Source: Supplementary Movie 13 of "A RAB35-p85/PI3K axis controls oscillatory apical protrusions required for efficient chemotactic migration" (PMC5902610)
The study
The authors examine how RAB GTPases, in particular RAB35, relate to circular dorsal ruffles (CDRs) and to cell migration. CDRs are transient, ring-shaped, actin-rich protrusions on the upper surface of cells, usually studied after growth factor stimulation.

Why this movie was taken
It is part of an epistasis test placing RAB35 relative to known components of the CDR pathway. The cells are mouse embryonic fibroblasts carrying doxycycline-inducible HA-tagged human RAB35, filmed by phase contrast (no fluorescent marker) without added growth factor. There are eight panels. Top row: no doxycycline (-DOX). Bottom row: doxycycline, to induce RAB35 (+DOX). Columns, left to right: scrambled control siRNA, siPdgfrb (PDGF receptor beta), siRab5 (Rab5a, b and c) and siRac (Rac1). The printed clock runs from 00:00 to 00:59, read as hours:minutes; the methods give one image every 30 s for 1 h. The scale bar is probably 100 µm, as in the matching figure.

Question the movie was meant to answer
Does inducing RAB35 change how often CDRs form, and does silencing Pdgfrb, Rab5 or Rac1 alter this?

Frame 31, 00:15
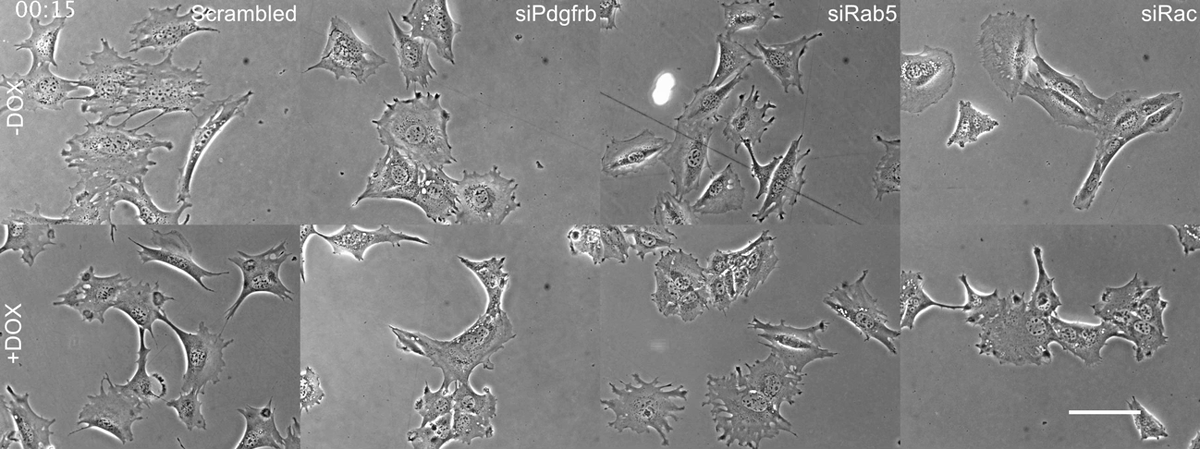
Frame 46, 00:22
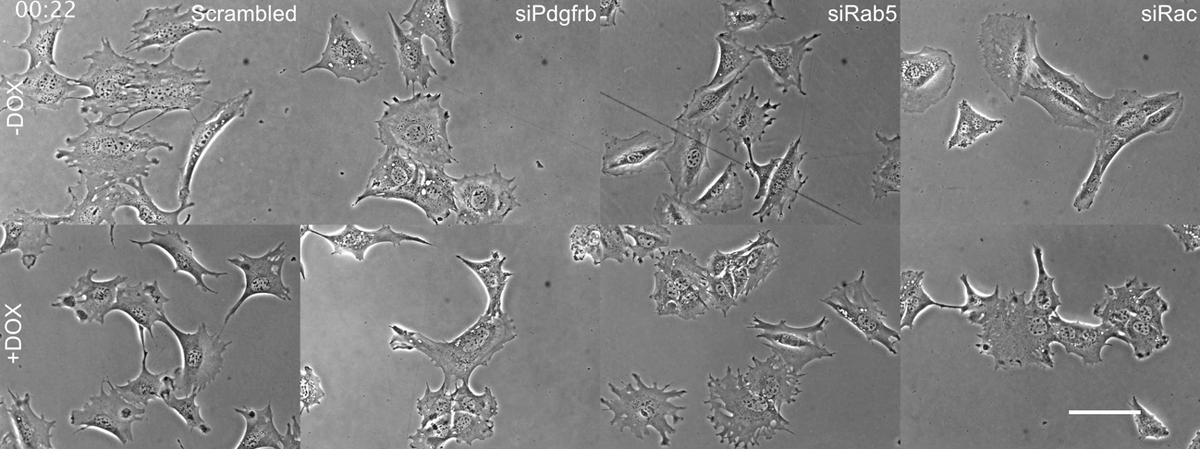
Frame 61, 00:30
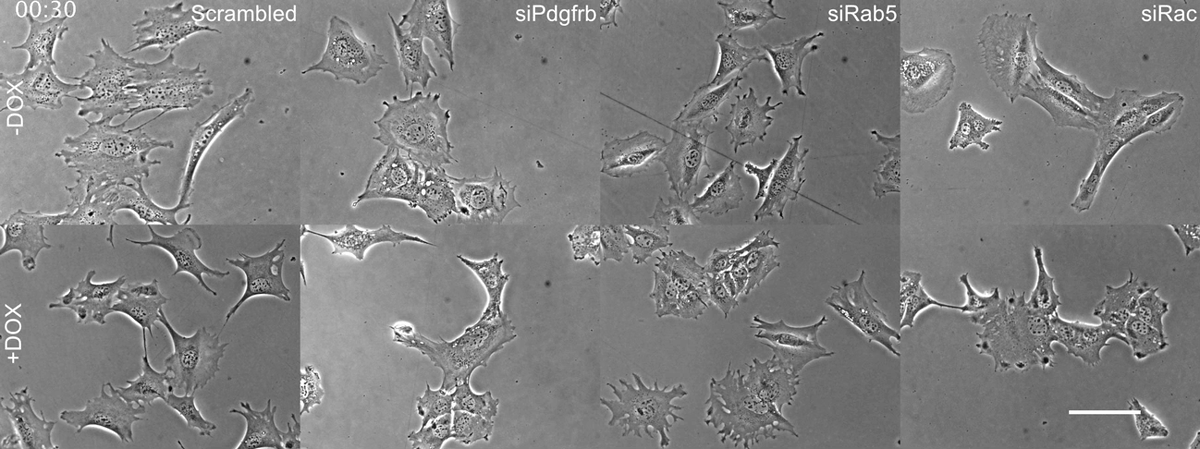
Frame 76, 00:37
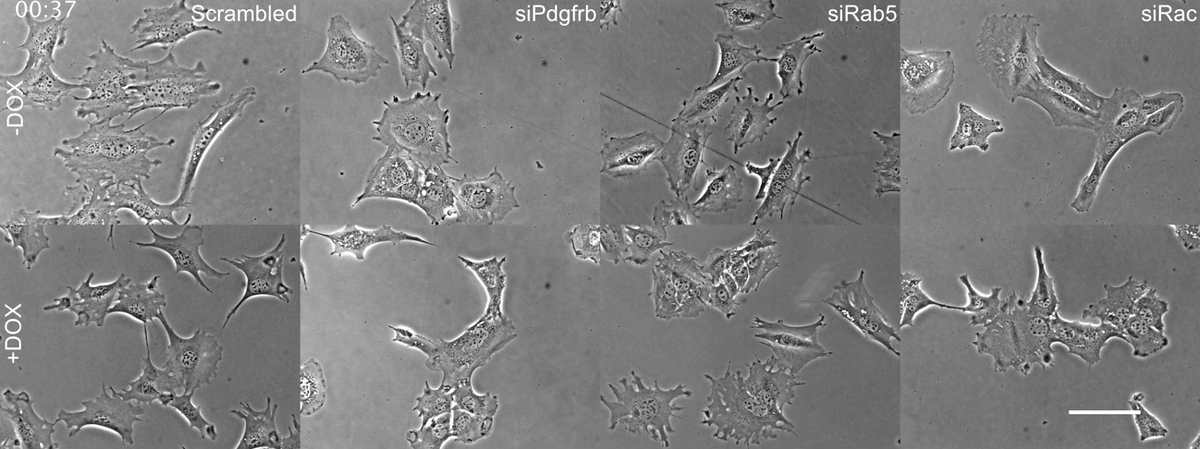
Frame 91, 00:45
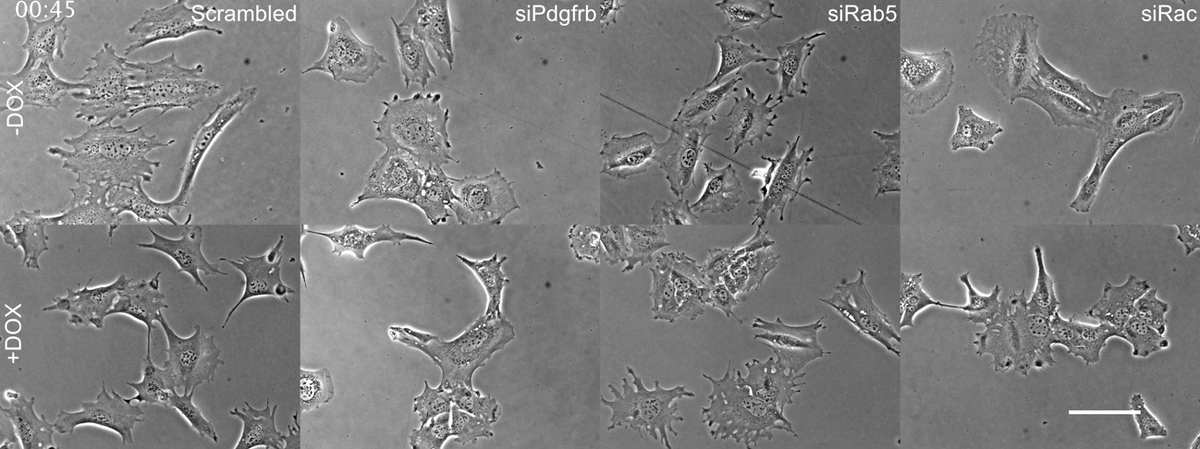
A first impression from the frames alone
Two CDR tempos: large thin-walled rings return after about half an hour, small compact rings every few minutes. Seen: the upper-left siPdgfrb cell gathers a wall into a dark body and bright vesicles around 00:20-00:22, then starts a similar round only near 00:42-00:44 and finishes near 00:49. The lower cell raises walls from about 00:18, closes the last by 00:35, stays dorsally quiet until about 00:55, then raises new walls. The star-shaped induced control cell repeats compact rings at one corner every 3-5 min. Inference: the recovery time of the dorsal actin system may grow with the membrane and actin spent per ring. RAB35 recycling might shorten recovery by returning membrane and so lower ring size, not only raise frequency. Silencing, field and cell shape also differ, and only two long intervals are seen.

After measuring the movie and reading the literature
Bigger dorsal ruffle rings may return more slowly
In this movie two uninduced cells make large ring bouts about 20 quiet minutes apart while one RAB35-induced cell makes small rings every few minutes, but a 2015 fibroblast study already reported slower return of larger rings, and nothing here tests whether RAB35 changes the wait.

Two tests decide this idea: does a larger ring predict a longer wait in the same cell, and does RAB35 change the wait at equal ring size? The first could be run only in one cell and came out against a relation (rho 0.11, p 0.73, 12 intervals), though its rings vary little in size. The second cannot be run on these movies.

What is seen is largely as described. In the uninduced, Pdgfrb-silenced panel, 2 of 2 named cells show one long gap each. The upper-left cell starts a dorsal wall at about 00:05, collapses it into dark bodies and vesicles by about 00:21, and starts a smaller round near 00:40. The lower cell is active from about 00:18 to 00:35 and again near 00:55. The wait by eye is about 20 minutes; half an hour or more is start to start. A smoothed automatic mask gives only about 12 minutes for the upper-left cell and does not cleanly recover the lower cell's gap.

The simple rule is broken in both directions. Large rings in the lower cell follow one another in 4-8 minutes within a bout. The induced star cell makes compact rings every 2-7 minutes at three corners, yet each corner also falls silent for 12 to over 30 minutes.

Other movies give single cells only. In Movie 15 an uninduced, unsilenced cell makes small rings at most 8-12 minutes apart, so small rings can return fairly quickly without induction. In Movie 6 an induced cell makes large events about 19 minutes apart, with 9-12 minute gaps; the larger event was followed by the shorter gap (n=2). That cycle is shorter than the 35-37 minutes of the siPdgfrb cells, so it does not count against a RAB35 effect, but imaging and conditions are unmatched.

The source reports about 20 minute recurrence under RAB35 and counts rings in all conditions, but I found no ring size or waiting-time relation (Figs 3d and 7b).

Novelty is settled by Bernitt and colleagues (PMC4289068), who reported that recovery times increase with ring size, that confined regions fire fast, and that a limited resource probably governs the dynamics. This is the reader's general proposal, already measured. I favour size and space as the main reason for the contrast, at about 50%, mostly on that paper. Whether RAB35 shifts the relation, and whether membrane recycling is involved, is untested.

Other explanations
1) RAB35 shortens recovery (reader's idea, via membrane recycling). For: induced star cell is fast; induced large events in Movie 6 recur at about 19 min start to start with 9-12 min quiet gaps, shorter than 35-37 min and about 20 min in the two uninduced siPdgfrb cells; RAB35 raises CDR number per hour (Fig 7b). Against: one uninduced cell (Movie 15) has short intervals with small rings. The Movie 6 comparison is 1 cell, LifeAct fluorescence against phase contrast, without matched silencing or size. Recycling itself has no marker in any movie opened. About 20% for shortened recovery; recycling as its cause is untested.
2) Bouts and pauses from changing cell state or local stimulation, unrelated to ring size. For: both fast and slow cells have bouts and silences; no size relation within the star cell; large rings repeat within a bout. Against: does not predict the published size relation. About 25%.
3) Pdgfrb silencing lengthens the wait. For: the two long gaps are both in siPdgfrb. Against: similar mean CDR counts in scrambled and siPdgfrb -DOX (Fig 7b, read by eye). No scrambled -DOX waits could be timed. About 5%.
4) Drift, focus or debris: does not account for the walls.

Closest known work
PMC4289068 (Bernitt 2015; passages and Fig 2 caption read; the figure image was not viewed). Same: live fibroblasts, repeated CDRs, small regions fire often, large regions fewer and slower, 'recovery times increase with CDR size' (Fig 2G), limited reactive species proposed, spontaneous CDRs without growth factor. Differs: no RAB35 or Pdgfrb manipulation. Left as new: only whether RAB35 shifts the size-to-recovery relation, which is untested.
PMC5481797 (Bernitt 2017; passages opened): bistable, mass-conserving front model; no size-to-wait test in those passages.
PMC5902610 (source; opened): about 20 min recurrence with RAB35; no size relation found.
PMC3080874 and PMC3737202: search results only.

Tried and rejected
My first draft set Movie 6's 20 min cycle against the 20 min quiet gap here; that mixed start-to-start with gap. Compared like for like, Movie 6 is faster than the siPdgfrb cells, and I withdrew it as evidence against RAB35. Automatic mask in the lower cell: edge movement contaminates it, so timings rest on viewing. Automatic peaks in Movie 15 -DOX: baseline drifts with spreading, so rejected and frames viewed. Areas under 40 px in silent star corners treated as noise. Scrambled -DOX: mask active throughout, so no wait estimate, and the reader's refuting test in that panel is not done. Search for RAB35 with CDR size and recycling found nothing closer.

